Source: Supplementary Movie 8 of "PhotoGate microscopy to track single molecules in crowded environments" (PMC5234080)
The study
The authors develop a live-cell imaging method that repeatedly photobleaches the boundary of a region of interest, to control how many fluorescent particles enter it, and apply it to proteins in cultured mammalian cells.

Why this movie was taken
It tests the method with a larger ring-shaped gate. A COS7 (monkey fibroblast) cell expresses the receptor EGFR fused to mNeonGreen, the only signal shown (greyscale). Before imaging, a 26 µm wide area of membrane was bleached with 80 outward spirals of a focused beam, 200 ms each. The gate beam was then swept around its edge every 4 s; gate-on frames have been removed. TIRF illumination is narrowed by an iris to the region of interest, so the rest of the cell is not deliberately lit. Whether EGF was added is not stated. Single panel, window 54 x 54 µm, no scale bar. The printed clock runs from 0.00 to 54.20 s; the stated rate is 20 frames per second, but many frames in the file are duplicates, so trust the clock.

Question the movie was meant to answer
With a larger gated region, what does the EGFR signal inside it look like, and how do its number, position and brightness behave over time?

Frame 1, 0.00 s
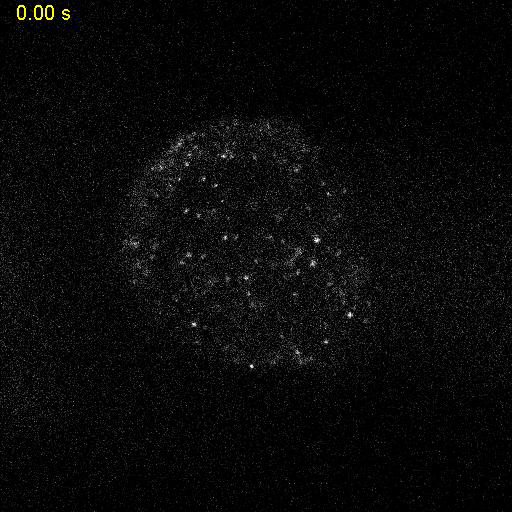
EGFR is a single-pass receptor tyrosine kinase that diffuses in the plasma membrane. In other work, EGF binding favours dimers and larger clusters, and receptors are taken up through clathrin-coated pits and endosomes. Here mNeonGreen marks each tagged receptor, and TIRF restricts excitation to the basal membrane and the thin layer of cytoplasm above it. A COS7 cell normally displays receptors too densely to separate, so the spiral bleach erased most of their fluorescence without removing the proteins: dark membrane here still contains EGFR. Unbleached receptors can then wander in from the surrounding membrane, and the gate should darken many as they cross. The test is whether the patch stays sparse enough to follow individual particles.

At the start, the patch is sparse. About 75 separate EGFR spots stand above noise in an area about 26 µm wide, mostly dim, with a handful much brighter. The dim ones could be single receptors or small oligomers; the bright ones are probably clusters, coated pits or vesicles near the membrane, but one frame cannot distinguish these. Diffuse signal is stronger along the upper-left rim, where unresolved receptors may be entering, or where membrane lit by the iris was bleached less completely. Darkness on the upper, left and lower sides probably reflects the iris, not absence of EGFR. On the right, the receptors end along an irregular contour well short of a full circle at the upper right, probably the cell's own free edge, so few receptors could enter from that side.

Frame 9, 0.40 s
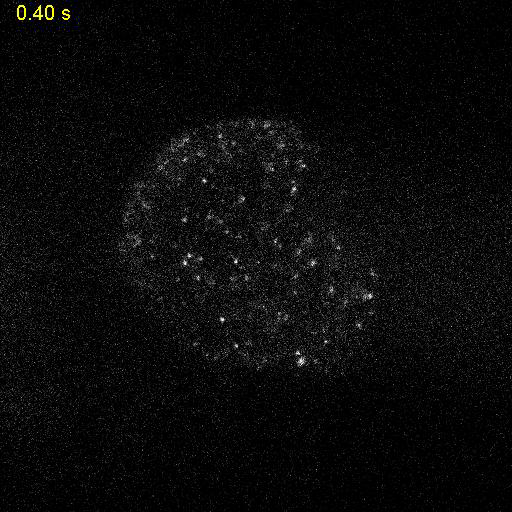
EGFR in the patch already behaves as at least two populations: most spots rearrange within 0.4 s, while a few stay put. Several dim spots, including a close pair on one side of the patch and one near the lower rim, hold their positions at each moment examined. These receptors are probably held in coated pits, in clusters or by the cortex, though docked endosomes could look the same. Other spots, including the brightest one inside the patch at the start, are gone from their places and new ones shine elsewhere. Some of this is presumably diffusion, but the gaps between old and new bright spots are often microns, too far for confident pairing. Blinking, bleaching or leaving the TIRF layer could contribute.

A broad, bright spot has come up beside a stationary one at the lower rim. It is brightest midway, then dimmer but still present, which would fit a cluster entering or a vesicle nearing the membrane. Overall density is little changed.

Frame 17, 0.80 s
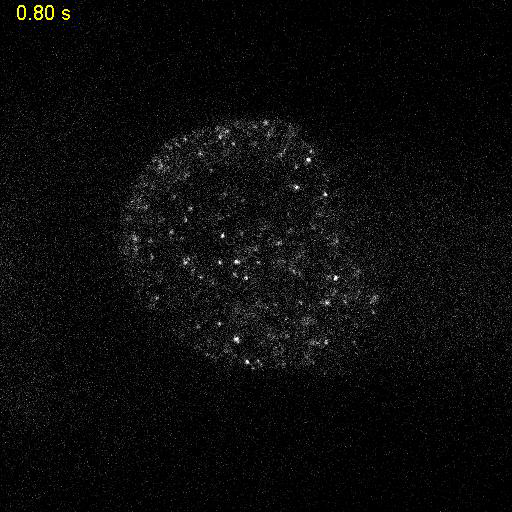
EGFR's held population now looks more convincing, while its mobile population keeps turning over. A short row of spots near the patch centre, one in the upper part and one near the lower rim keep their places within a few tenths of a micron through 0.8 s, far less than the shift of most neighbours. Two more receptors or groups were absent at 0.40 s, appear midway and then stay put, as if mobile receptors were captured or a dark fluorophore recovered. Several spots change brightness without moving, so brightness alone cannot yet give receptor number.

One bright particle near the lower edge shifts about 0.7 µm inward in 0.4 s, a step plausible for membrane diffusion, though a single track cannot exclude transport.

The broad spot at the lower rim has gone from its place, as has the neighbour I called stationary; stable cluster entry is now less likely than a brief passage or an excursion in depth. The patch is beginning to refill: about 90 spots now stand above noise, against about 75 at the start, as expected if bright receptors enter or fluorophores recover from dark states.

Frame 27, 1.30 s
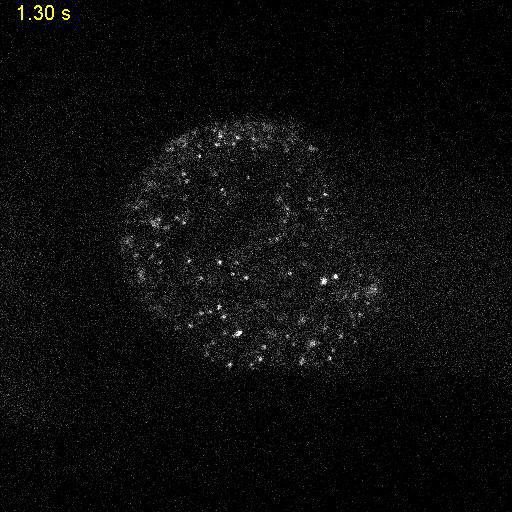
EGFR keeps refilling the patch, and its held population persists. About 100 spots now stand above noise, against about 90 at 0.80 s and 75 at the start, so entry and fluorophore recovery together outpace loss. One spot near the patch centre, one beside the lower-right bulge and one near the upper-right edge keep their places from 0.80 to 1.30 s. A neighbour in the central row stays put but dims by about half between 1.20 and 1.30 s; one fluorophore in a small group going dark, or a fluctuation in depth, could each explain it. At the lower left, a row of spots about 1 µm apart builds up, two of them fixed since 0.90 s, as if receptors were caught at separate anchoring sites.

The bright particle near the lower edge pauses until 1.00 s, shifts about 0.5 µm by 1.20 s, then looks brighter and elongated, possibly two particles meeting. Beside a held spot on the right, an even brighter one appears within 0.1 s, perhaps an arriving cluster or vesicle.

From 1.00 s, a faint curved band borders the dim upper-central membrane and persists, perhaps a membrane fold or tubule carrying EGFR.

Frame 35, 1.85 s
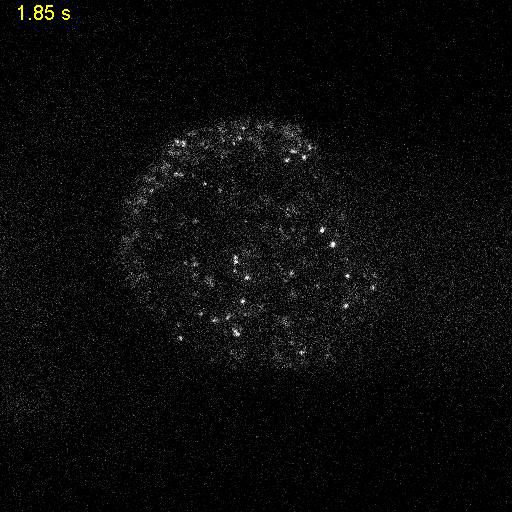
EGFR inside the patch is probably being thinned here by a gate sweep, while its held receptors survive. The clock jumps from 1.50 to 1.75 s, about the length of one sweep, and afterwards the left and lower margins have lost many discrete spots. Bleaching at the border would do this, although interior losses need blinking, bleaching or exit from the TIRF layer as well. Some diffuse rim signal remains, and several spots appear by the upper-right rim at 1.85 s, perhaps receptors entering after the sweep.

Two spots near the centre still hold, and the bright particle near the lower edge has stopped since 1.30 s, as if captured. On the right, a bright spot appears by 1.40 s and stays put, while its neighbour shifts about 1 µm across the gap, then pauses.

Confinement also ends: the spot I called held on the right moves about 1.2 µm outward. The curved band has faded, weakening the fold or tubule reading.

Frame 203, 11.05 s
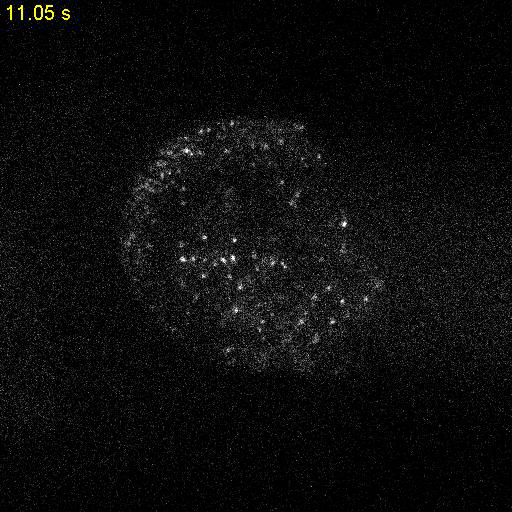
EGFR in the patch follows a fill-and-thin cycle around a roughly steady number. The clock skips five more times by 11.05 s, about every 1.85 s, each probably marking a gate sweep whose frames were removed; the stated 4-s interval does not match this clock. About 110 spots typically stand above noise before a skip and about 90 after it, and the number recovers before the next. In other work EGFR typically diffuses only a few microns in 9 s, so new central spots are unlikely to be mostly rim receptors; local rearrangement, dark-state recovery or vesicles reaching the membrane could supply them.

Loss at the skips is steepest, about 30%, along a band that follows the left and lower margins and runs inside the grainy upper-left rim. That rim loses only about 18%, like the interior. The gate therefore probably passes inside the rim, and many receptors crowded there have not yet crossed it.

Holding lasts seconds but is not permanent. One upper-right spot stays within about 0.1 µm from 9.20 to 10.80 s and is gone or displaced after the skip, with a faint streak beside its place.

From about 10.2 s, EGFR spots gather along a nearly straight central row, about 11 µm long by 11.05 s, though its members change. Cortical actin, a membrane fold or a vesicle track might align them; chance remains possible.

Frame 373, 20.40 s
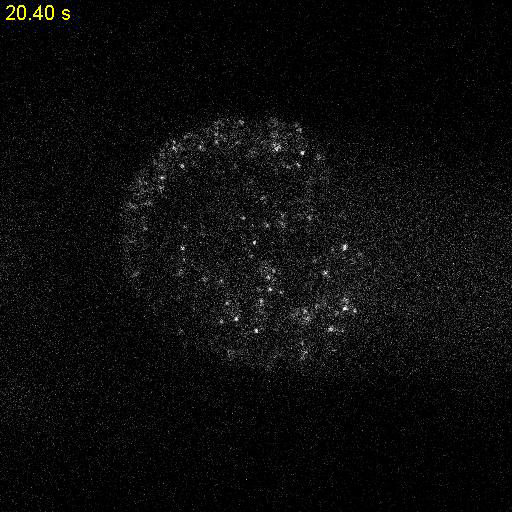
EGFR in the patch has just been thinned again by what is probably a gate sweep. The clock skips from 20.15 to 20.40 s, and spots above noise fall from about 107 to 73. Five such skips have passed since 11.05 s, still about 1.85 s apart, and between them the patch refilled each time to about 90 to 115 spots. The loss is again deepest in a band just inside the upper-left rim and along the left and lower margins; the rim itself stays grainy, as expected if it lies mostly beyond the gate and supplies receptors.

Some receptors are held while others come and go. A lower-central spot stays within about 0.1 µm from 18.55 to 20.15 s, then is lost across the skip. To its left, another site holds signal throughout while drifting under 1 µm, and up to five spots crowd around it from 18.95 to 19.65 s before the group loosens. A coated pit or actin-bounded domain could trap receptors there; a vesicle cluster is also possible. A bright spot lay within about 0.6 µm of this site at 11.05 s, hinting at reuse.

The straight row had dispersed by 18.55 s, so my fixed fold or track idea weakens; brief or chance alignment is likelier.

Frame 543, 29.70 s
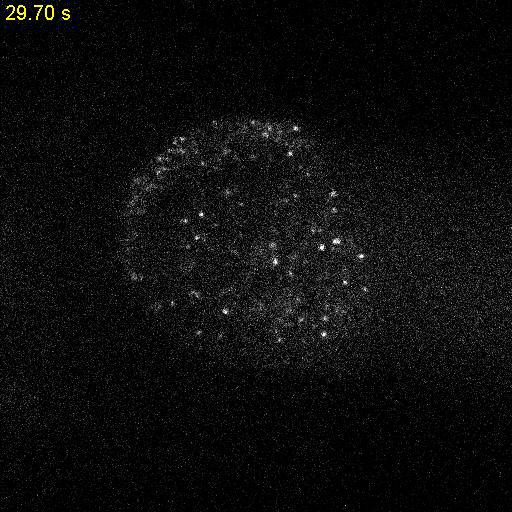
EGFR in the patch again fills and is thinned. After a clock skip ending at 27.85 s the lower-left membrane is sparse; dim receptors fill it by 28.65 s, and spots above noise climb from about 85 to a peak near 120 at 29 s. The next skip, 29.45 to 29.70 s, takes the number to 75, with most loss across the left and lower membrane. Skips have kept coming about every 1.85 s, so these are probably successive gate sweeps. The refill reaches deep into the patch, so recovery of mNeonGreen from dark states may add to receptors diffusing inward.

Held EGFR outlasts the thinning. One spot left of centre stays within about 0.1 µm from 28.05 to 29.70 s, and one on the right within about 0.5 µm from 28.25 s. A dimmer lower-left spot has kept its place within about 0.2 µm since 25.5 s, through three skips and at a nearly steady brightness, as expected of one receptor or a small group firmly anchored in a pit or by the cortex.

Holding also ends: a bright spot at a lower-right site seen from 29.05 s has probably moved off, with a particle of like brightness about 1.4 µm away at 29.70 s.

Near the centre, a blurred glow precedes a sharp spot that then stays, perhaps a vesicle nearing the membrane or mobile receptors being captured.

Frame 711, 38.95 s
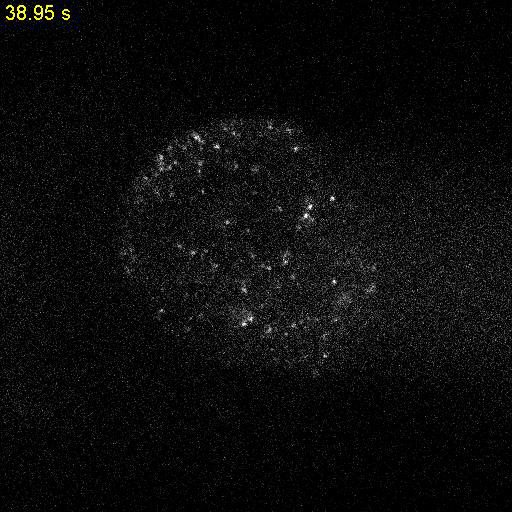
EGFR in the patch still turns over, but supply no longer quite matches losses. Sweep-like clock skips continue every 1.85 s, the latest from 38.65 to 38.95 s, and cycle-averaged spots have slipped from about 90 near 29 s to about 70. Depletion of bright receptors outside the gate could explain this, since the grainy upper-left rim has dimmed too. The bright spots held on the right at 29.70 s are gone, so holding there probably ended, although bleaching would look the same.

The lower-left anchored spot lasted until about 36.65 s, some 11 s in all, without clear dimming, then disappeared within a few tenths of a second, consistent with one fluorophore bleaching or blinking, or with release.

The clearest trap is now right of centre. One bright spot stays within about 0.1 µm from 36.85 to 38.95 s, while a neighbour wanders within about 0.7 µm until 37.65 s. Other spots come and go around it, and another bright one lies about 1 µm away at 38.95 s. A coated pit beside an actin-bounded domain could anchor one receptor group and briefly corral others; a docked vesicle is also possible.

Near the lower right, another spot holds from 37.25 to 38.35 s and is then lost; a second spot already lay about 1 µm inward, so release is not shown. In the lower centre, a spot gains a close neighbour and a hazy surround, perhaps a vesicle or receptors gathering.

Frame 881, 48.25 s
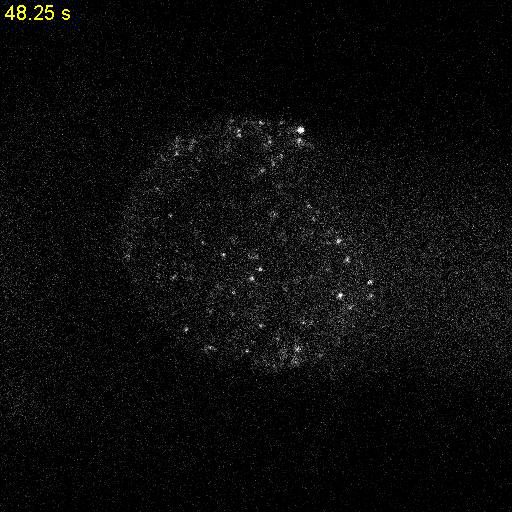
EGFR supply to the patch is now clearly falling behind. Spots above noise number about 56 at 48.25 s, just after a clock skip from 47.95 s that is probably another gate sweep, against about 70 just before it and about 100 in early cycles. Bleaching under imaging and depletion of bright receptors in the nearby membrane could both contribute. The bright trap right of centre at 38.95 s has lost its bright members.

Holding sites still work. The lower-left site that emptied at about 36.65 s was occupied again from about 39.65 to 44.4 s, within about 0.1 µm of the old position and at similar brightness, so either a dark fluorophore recovered or the site caught another receptor. A central pair about 1 µm apart stays within roughly 0.2 µm from 46.35 to 47.65 s, one member fading, perhaps two coated pits or cortical anchors. A lower-central spot holds similarly from 46.75 to 48.25 s. Near the left margin, another pair appears by 47.05 s and holds until 47.85 s; across the skip one is lost and the other nearly so as that margin thins, fitting gate bleaching, although release is possible.

At the upper-right rim, a recurrently occupied site, bright for most of the time since 46.45 s, becomes the patch's brightest at 48.25 s. Receptors may be clustering there, or a vesicle nearing the membrane.

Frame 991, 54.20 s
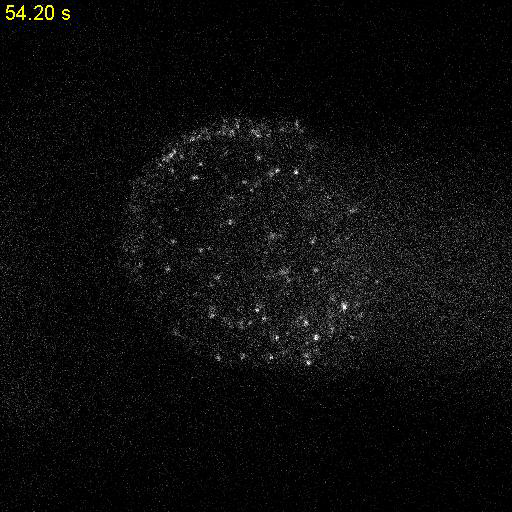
EGFR in the patch ends the movie sparser than it began its cycles, though replenishment persists. Spots above noise reach a low near 55 around 50 to 52 s and recover to about 70 by the end, still well below the roughly 100 of the first 10 s. Late entry of bright receptors and dark-state recovery could both supply this rise. The brightest spot at the upper-right rim is gone by 52.35 s, so no lasting cluster is evident there.

A gate sweep probably falls in the clock skip from 53.55 to 53.80 s, one of a series about 1.85 s apart. Before it, receptors crowd a band several microns deep at the upper left; afterwards the outer 2 µm is nearly as bright, while signal has fallen by up to about a fifth over the next few microns inward. This is what a gate passing inside the rim would do: the narrow bright rim left behind is mostly membrane the beam does not reach.

Held sites also turn over. A lower-right spot stays within about 0.2 µm from 52.35 to 53.05 s, shifts slightly and is lost by 53.35 s. By 53.80 s several spots lie nearby, one of them already there before the skip, and four keep within about 0.7 µm until the end, perhaps coated pits or actin-bounded domains trapping receptors, or vesicles arriving.

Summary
EGFR diffuses through the basal membrane and alternates between moving freely and pausing at sites that hold it. Bleaching darkened most tagged receptors here without removing them, and the gate limits how many bright ones enter. The patch first refills, from about 75 spots above noise at 0 s to about 110 by 1.5 s. It then cycles: the clock skips 29 times, about every 1.85 s, and across each skip the number typically falls by 15 to 20%, then recovers. The dips at 1.75, 20.40, 29.70 and 48.25 s all fall at skips, so they are probably gate sweeps, although the stated interval is 4 s; the clock or that figure must be off.

Loss at the skips is about 30% along a band roughly 20 to 23 µm across, against about 15% inside it and at the outer rim. The haze beyond the cell also loses about 15%. Held spots keep their brightness, so illumination did not simply dip. The band runs inside the crowded upper-left rim, so many receptors there had not crossed the gate. Diffusion and recovery of mNeonGreen from dark states could both refill the interior; reversible darkening is known for GFP-like tags (PMC4169462).

Many receptors stayed within about 0.3 µm for one to two seconds, and one lower-left site stayed occupied for about 11 s (25.5–36.65 s). In other work EGFR switches between free, confined and immobile states, the immobile one lasting about a second and tending to aggregate in coated pits even without ligand (PMC4648588). Coated pits, cortical barriers or docked vesicles could hold receptors here.

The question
Largely answered for what the signal looks like. EGFR appears as separate spots across the patch, with crowding at the upper-left rim. Their number averages about 100 from 2 to 12 s, about 75 by 30–40 s and 57 near 50 s, ending near 70: sparse throughout, but falling by about 40% before a partial recovery. Bleaching and depletion of bright receptors nearby could explain the decline. Positions show mobile and held receptors. Most spots are dim, a few are bright, and some change without moving; no lasting growth into bright clusters is evident. Receptors per spot remain unknown without step counting, and many links between noisy frames are ambiguous. This movie has no ungated control; in the paper's ungated movie of a smaller, 17 µm area, the patch fills to a largely saturated glow within 13 s, which supports a gate effect, though conditions differ.

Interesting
1. EGFR repeatedly occupies a site near the lower-right margin, bright in about a fifth of all frames and in many separate episodes (for example 2.55–4.05, 24.8–27.15 and 48.25–48.95 s). A lasting coated pit, adhesion or actin-bounded domain could recapture receptors; repeated vesicle docking is possible. After 29.45 s a bright particle leaves this area, covering about 2 µm in 0.65 s and slowing, which diffusion could explain without transport. Confidence: high for reuse, low for cause. Test: image clathrin, paxillin and Rab5 alongside EGFR, and perturb actin.

2. EGFR returns to an anchored lower-left site. Signal of nearly steady brightness lasts about 11 s, disappears at about 36.65 s, and is back within about 0.1 µm from 39.65 to 44.4 s. A fluorophore on an anchored receptor may have blinked, or the site may have caught another receptor. Confidence: high for the hold and return, low for cause. Test: step counting with a more photostable tag, alongside clathrin.

3. EGFR crowds the upper-left rim but not the right side. The gate band lies inside that rim, leaving lit membrane that escapes bleaching, while the irregular right contour is probably the free cell edge, with little membrane beyond it to supply receptors. Confidence: high for asymmetry, moderate for this explanation. Test: image the whole cell beforehand, show the gate-on frames, then shift the gate.

